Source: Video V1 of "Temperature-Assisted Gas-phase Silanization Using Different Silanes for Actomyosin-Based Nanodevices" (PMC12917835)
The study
The authors coat glass and polymer surfaces with different silanes from the vapour phase in a vacuum oven, and use in vitro motility assays to test how compatible each surface is with purified myosin motors and actin filaments.

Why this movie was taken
It is one of the motility assays. From the file order and the supplementary list it should be glass coated with FOTCS, a fluorinated silane; the frames carry no label to confirm this. There are no cells. The floor of a flow cell was incubated with heavy meromyosin (HMM, a motor fragment from rabbit skeletal muscle; not labelled), then BSA, then rabbit actin filaments labelled with rhodamine-phalloidin, then assay solution with 1 mM MgATP, at 22 °C. Single panel, greyscale epifluorescence, 100× oil objective; bright lines are actin filaments. The methods state 5 frames per second over 40 s, but this file has 60 frames, so its exact timing is unsure. No clock or scale bar is visible.

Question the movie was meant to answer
How do the actin filaments behave on this coated surface over time, and do they all behave alike?

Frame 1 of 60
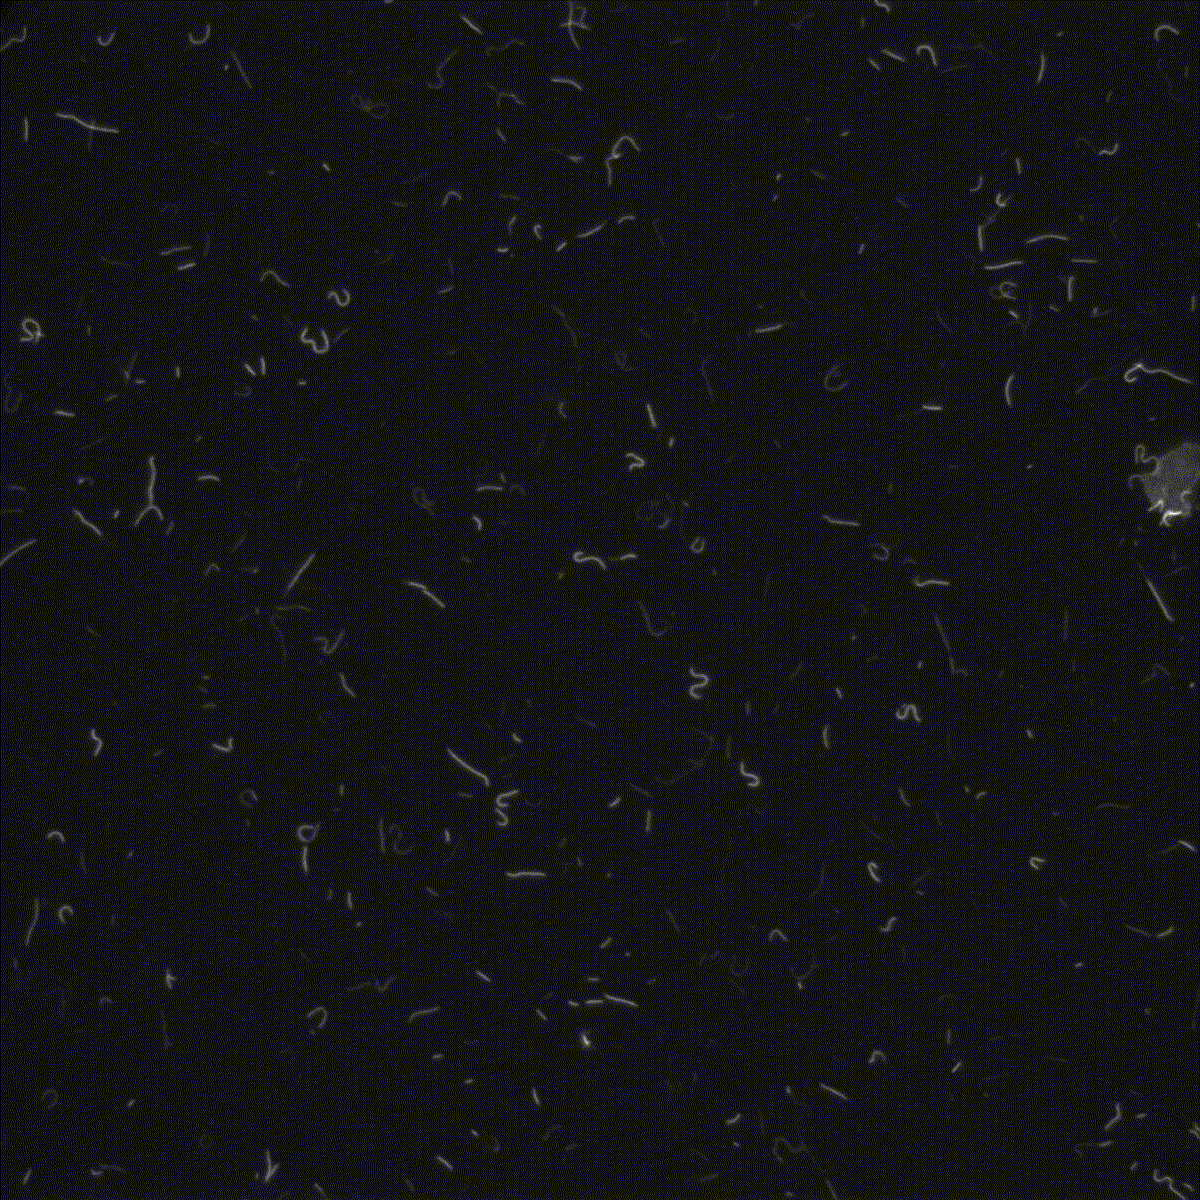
This is a reduced actomyosin system: HMM, the two-headed soluble fragment of muscle myosin II, is adsorbed to a coated surface and works on phalloidin-stabilised actin filaments lying above it. In motility assays generally, each head binds ATP, lets go of actin, hydrolyses the ATP, rebinds and strokes toward the barbed end, so the filament slides with its pointed end leading. Smooth sliding needs enough heads adsorbed with their motor domains free. Heads that are damaged or badly oriented can hold actin without cycling and act as tethers, so filament motion reports how well the coating preserves motor function.

At the start, the surface has captured many actin filaments, from short fragments to long strands, in no common direction. Many are straight, but others are tightly hooked, looped or serpentine. Actin is stiff over several micrometres, so such bends suggest forces or multiple attachments holding them, perhaps working heads pushing a filament against a tether; curved landing could also contribute. Filaments differ markedly in brightness; the faint ones may carry less dye, lie slightly out of focus or have moved during image averaging. A glowing patch at one edge, with filaments around it, is probably an aggregate. One frame cannot show which filaments are sliding, pinned or stationary.

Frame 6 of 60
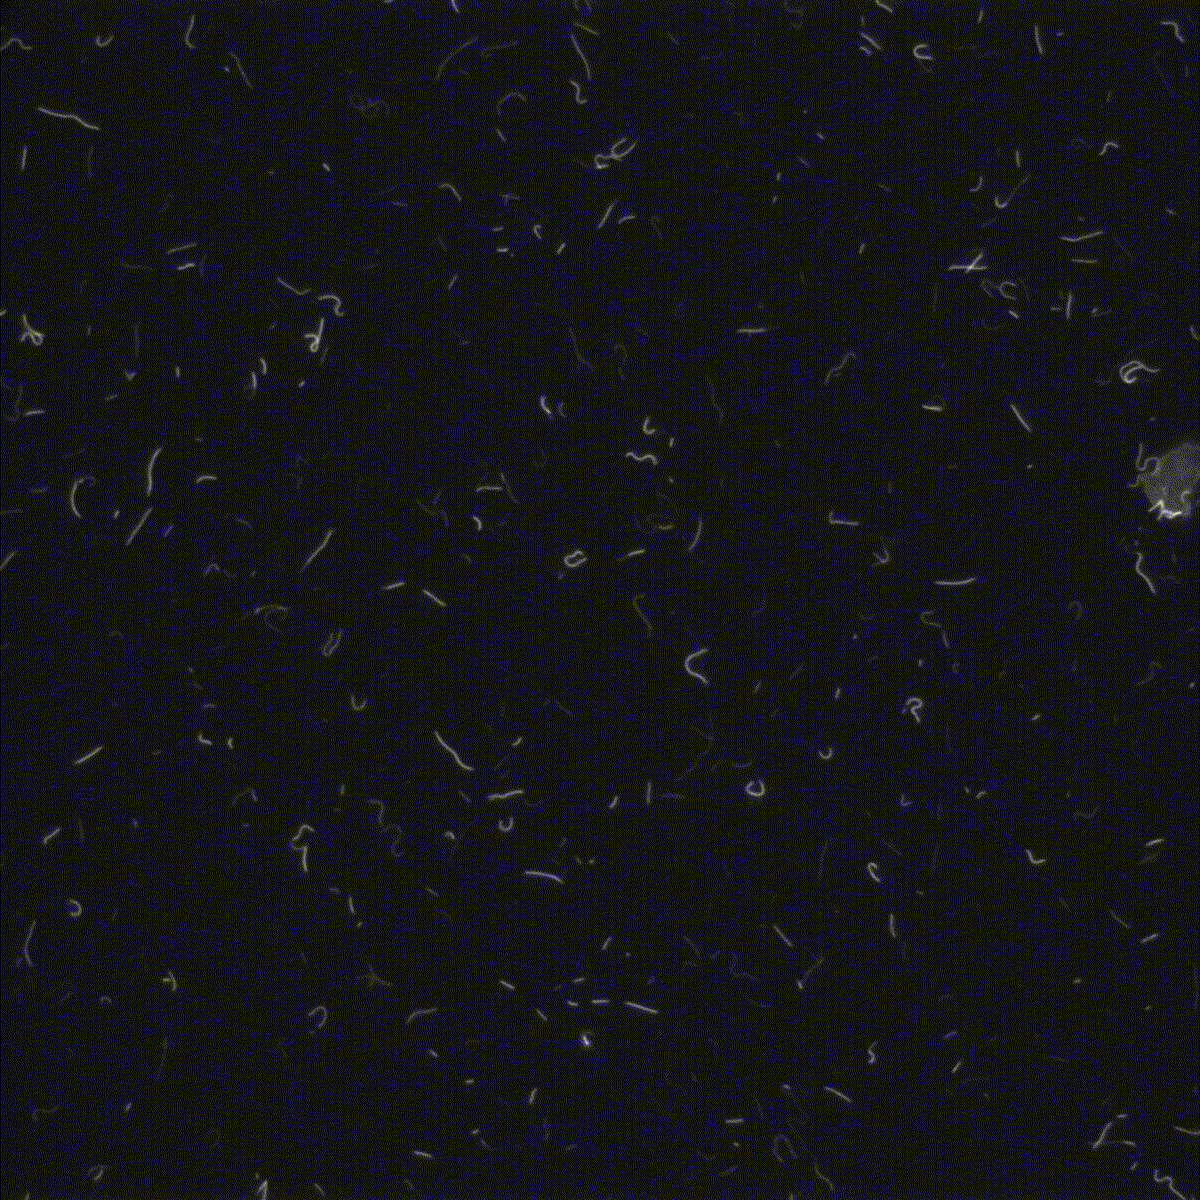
HMM on this surface is cycling and moving actin, but the filaments do not all behave alike. Many filaments advance steadily along their own axes, several by half a length or more, as expected when successive heads pull in the same direction along a polar filament. They head in different directions, which argues against flow or drift. Dim filaments move too, so faintness does not mark an inactive population.

Curved filaments are also changing shape: one S opens into a C, another closes into a ring, and a hooked one draws its straight tail into its coil. Some bends are therefore paths the body follows behind a wandering leading tip, so my first note leaned too heavily on tethers.

Other filaments, many of them short, barely move, and one mainly bends at one end. Inactive heads or direct surface binding could hold them. A straight filament buckles as it nears the aggregate, probably because its front is impeded while heads behind keep pushing.

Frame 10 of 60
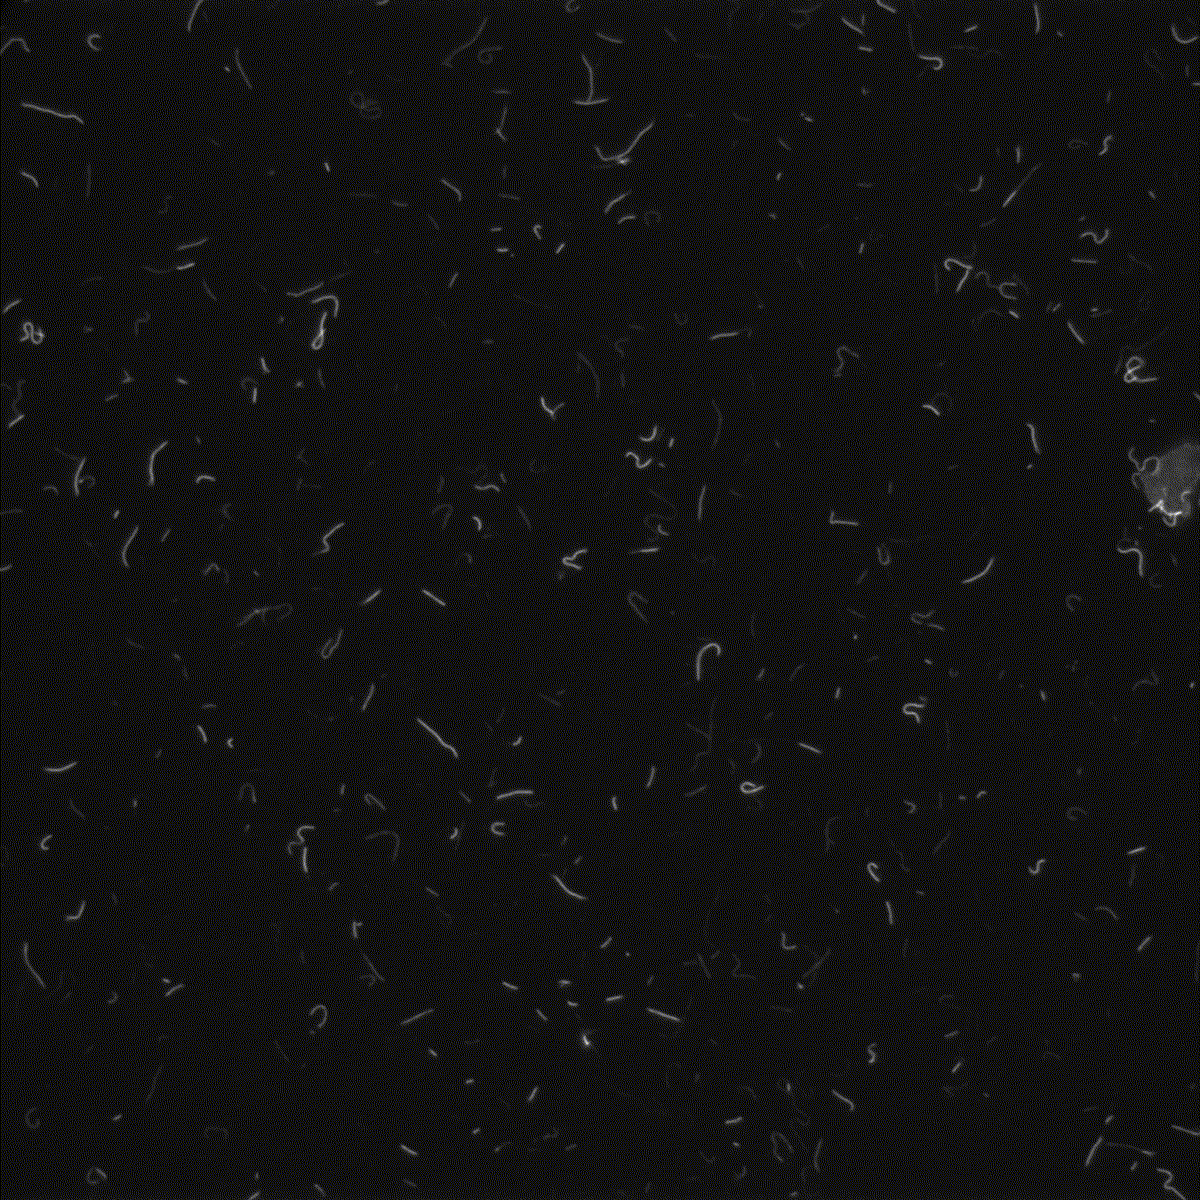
Sliding continues over this interval, and the motile filaments show how they steer: the leading tip sets the course and the body follows. A C-shaped filament curls its front over into a hook while its rear straightens; a small U slides out into a nearly straight rod; and a long slider runs its straight front out of a bright tangle, where at least one other filament lies across it. The front segment beyond the last engaged head is probably free to swing thermally until another HMM binds it. Several clearly sliding filaments cover similar distances, consistent with cycling heads being spread widely over the coating.

The ring noted earlier now has a projecting tail, so it was a passing shape. The filament beside the aggregate has turned its front aside, and its body follows, so the front was deflected or simply changed course rather than being blocked.

Others stay put, including an L-shaped filament and a straight, moderately long one, so immobility is not confined to short fragments. A serpentine filament changes shape without travelling, suggesting a pinned point with working heads elsewhere.

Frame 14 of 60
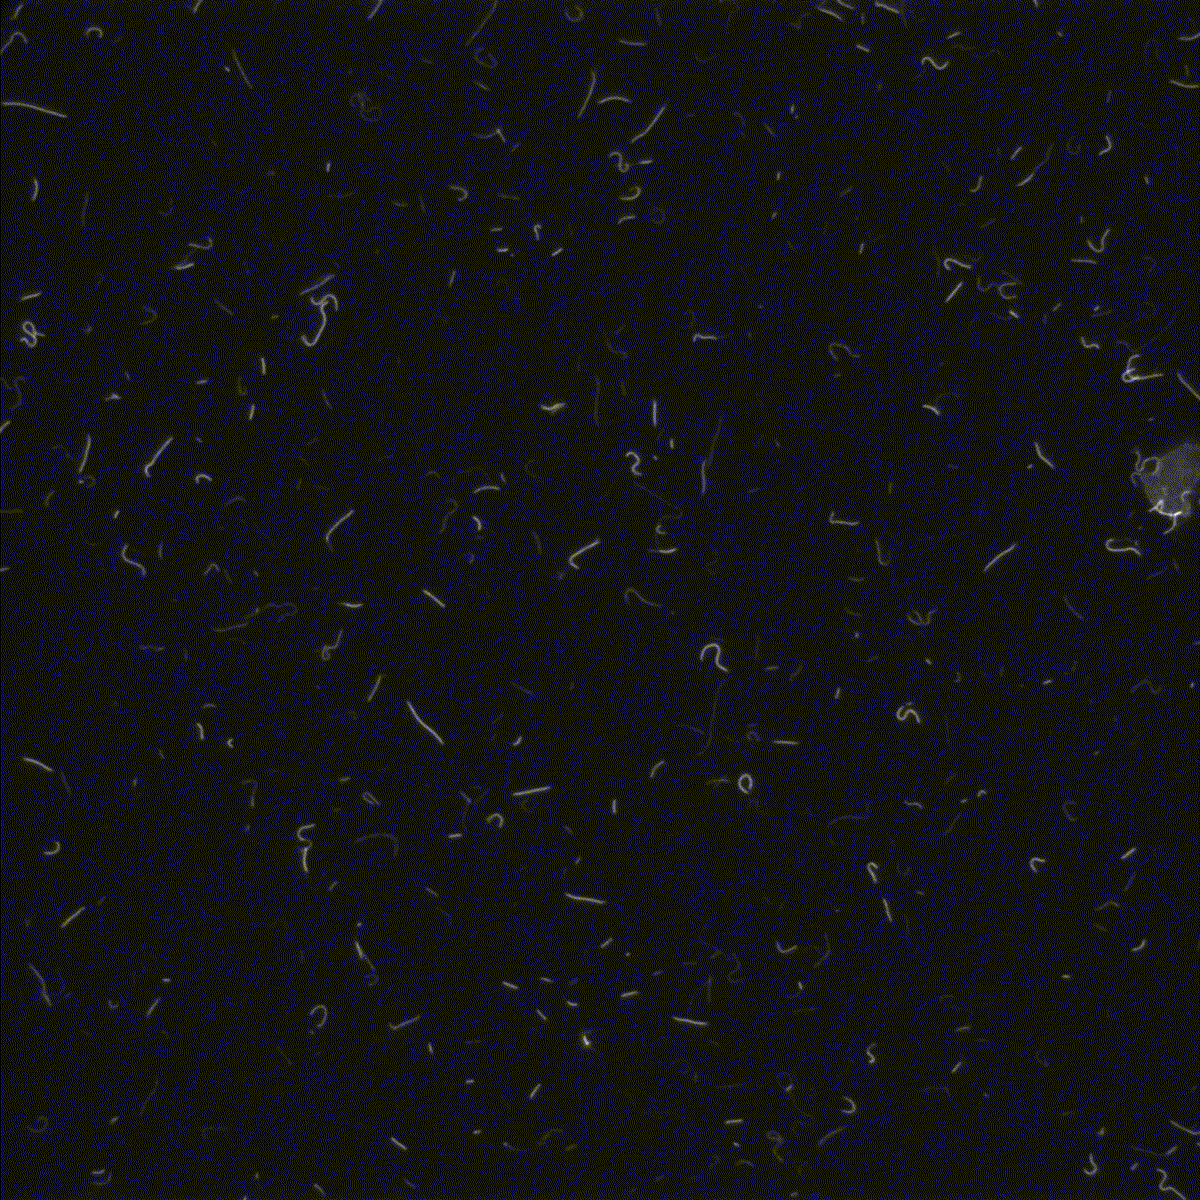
HMM keeps driving the filaments over this interval, and filaments that met now separate, so contact does not bind them together. A crossing pair near the top of the field comes apart, and a straight filament slides out from under a hooked one that stays put. This argues against strong crosslinking and shows that neighbours on nearly the same patch can differ in mobility, so tethering is probably local or filament-specific rather than regional.

Long and short motile filaments cover broadly similar distances, as expected if cycling heads set the pace. Their tips can reverse their turn: the large hook becomes an S as its front swings outward, while other bent filaments run out almost straight.

Two filaments stay on tight curves: a short C turns round almost in place, and a loop draws in its tail and closes into a ring. Circling or a pinned front could explain the ring. The L-shaped and straight stationary filaments still have not moved, and several filaments remain at the aggregate, suggesting lasting attachments there.

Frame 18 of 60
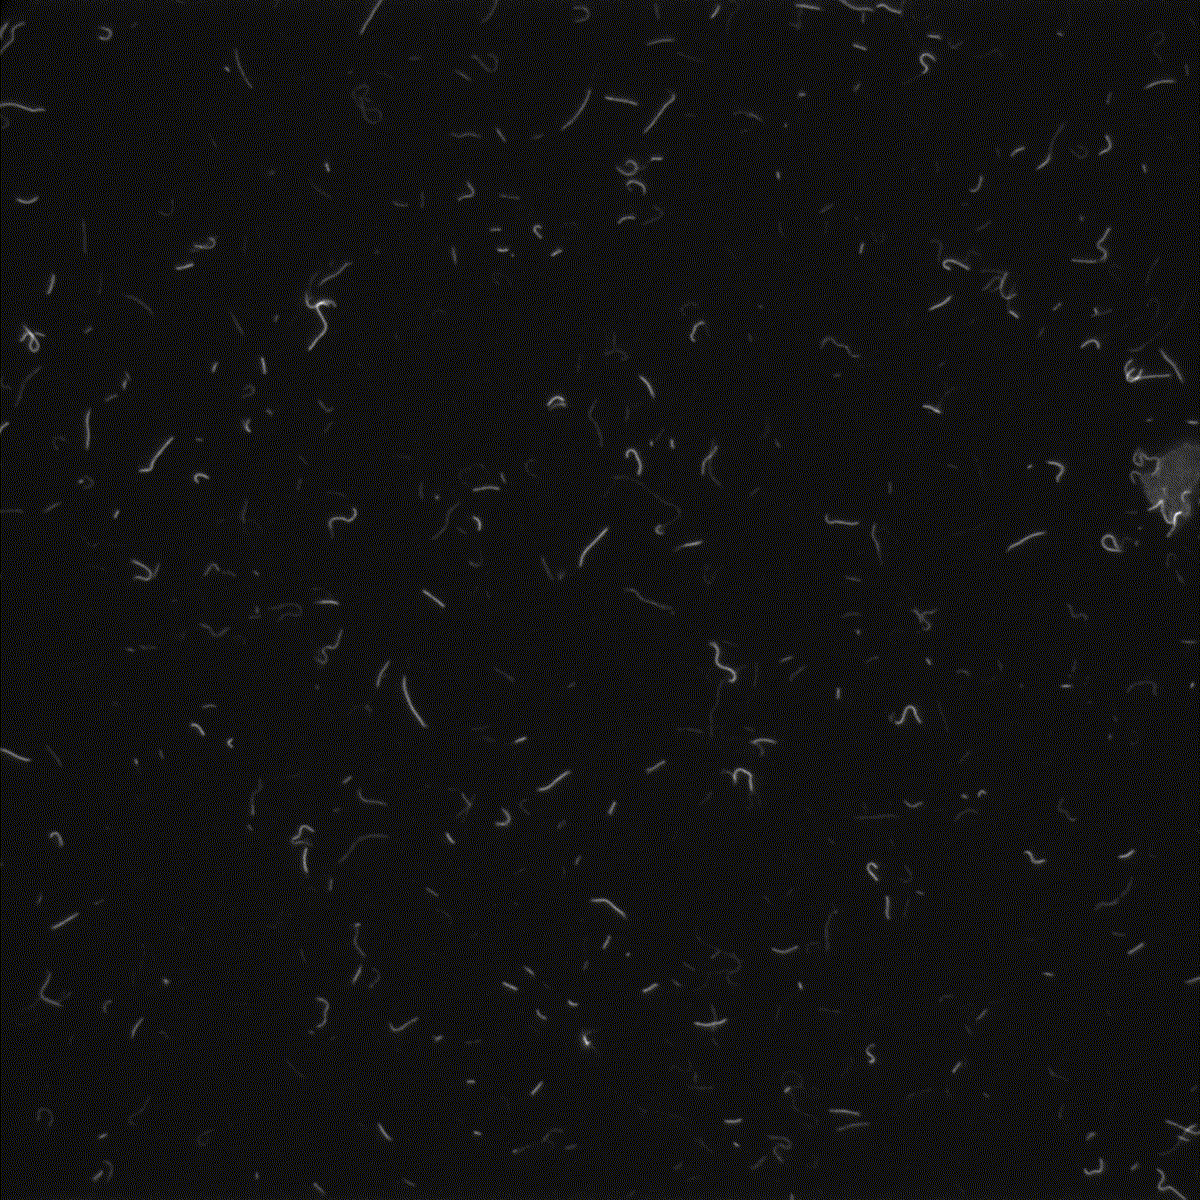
HMM continues to propel most filaments, and bends again prove transient. The bright ring closed last time has opened into an arch while barely leaving its spot, so it was neither a fused nor a lasting circle. Its front may have steered out of the turn or come free of a hold; these frames cannot separate the two. Nearby, a large hooked filament feeds its rear over its own bend while its front advances and curls, and another pulls its hooked tail out straight.

One filament behaves differently: its front hardly advances while its rear moves up, and the body crumples into a wave. Heads behind are probably pushing against a hold on the front. Beside the aggregate, a hooked filament curls into a small loop, perhaps for a similar reason. A little farther from it, a filament that had been advancing bends its front sharply and loses headway.

The straight filament has not moved, and neither has the long arm of the L, but the L's short arm has begun to tilt. Only part of that filament is therefore held, and durable attachment coexists with shorter-lived interruptions.

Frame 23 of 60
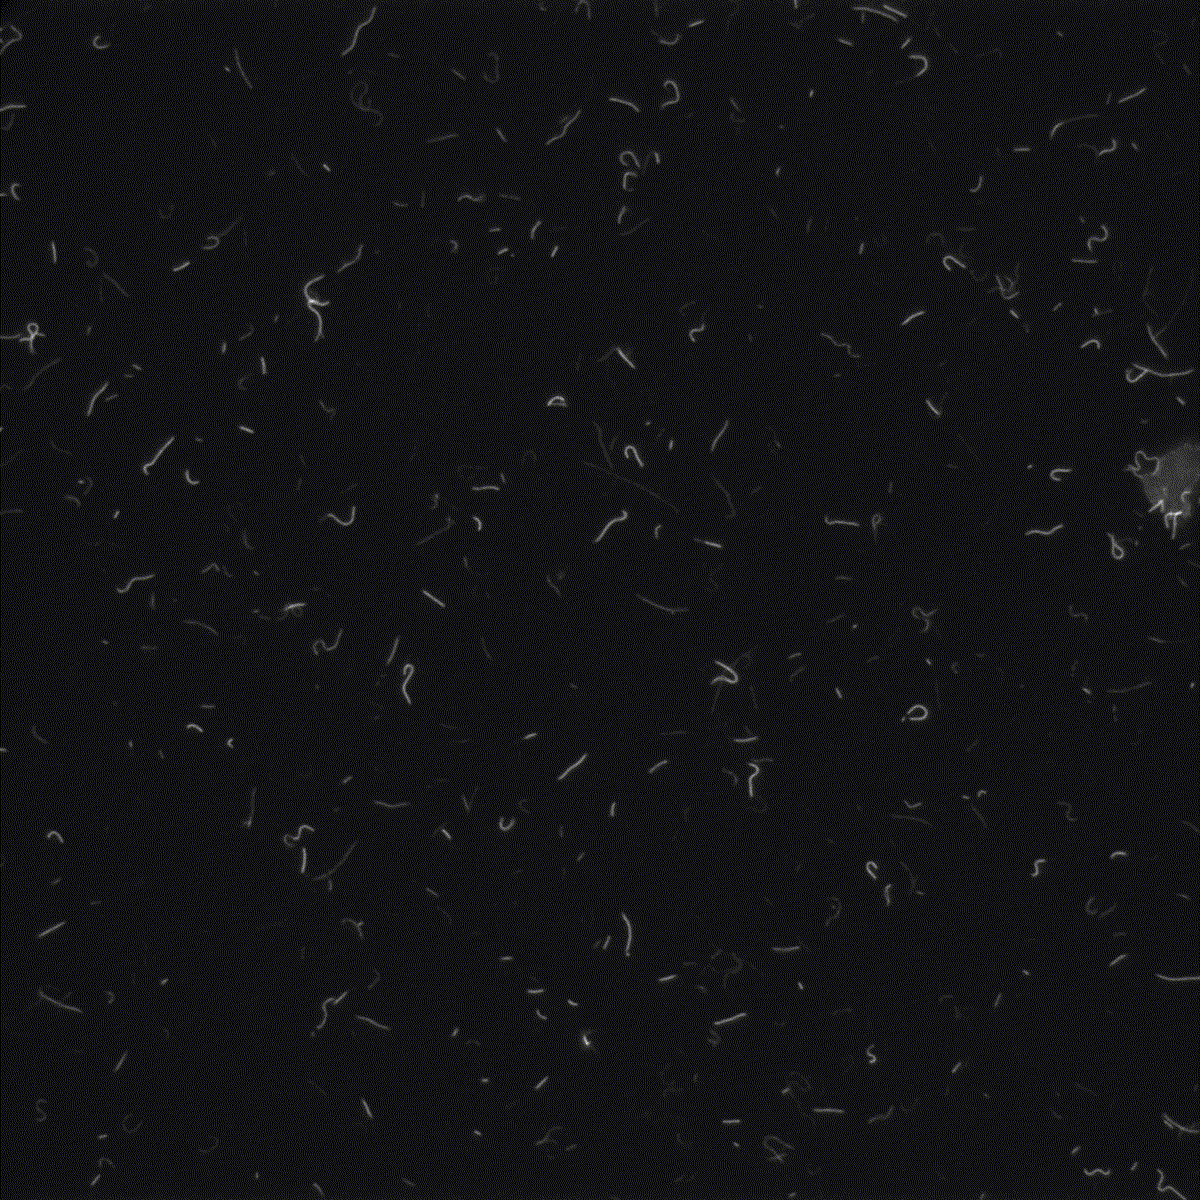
HMM keeps most filaments sliding, and the main event now is leading tips turning sharply back on themselves. A long, straight filament advances slightly, then its front hooks round into a narrow crook while its rear keeps coming up. An S-shaped filament folds its front back under its body, and another straight slider has just begun to hook. Phalloidin-actin is stiff, so bends this tight probably need motor force, perhaps heads behind pushing against a briefly held tip. Thermal swinging of the tip probably accounts better for gentler turns, such as the broad arc another filament traces while travelling.

Bends are also erased: a long, faint filament pulls out of its hook into a nearly straight line, showing that its front kept moving along a straighter course. An arch has curled into a loop on the same spot, consistent with circling or a hold on one end.

Near the aggregate, two sliders lose headway: one curls into a C almost on the spot, while a longer one stops advancing at its front and its body begins to wave. The looped filament closer in also reshapes without getting away. Holds may be frequent in this area. The straight filament and the L's long arm stay fixed while neighbours slide.

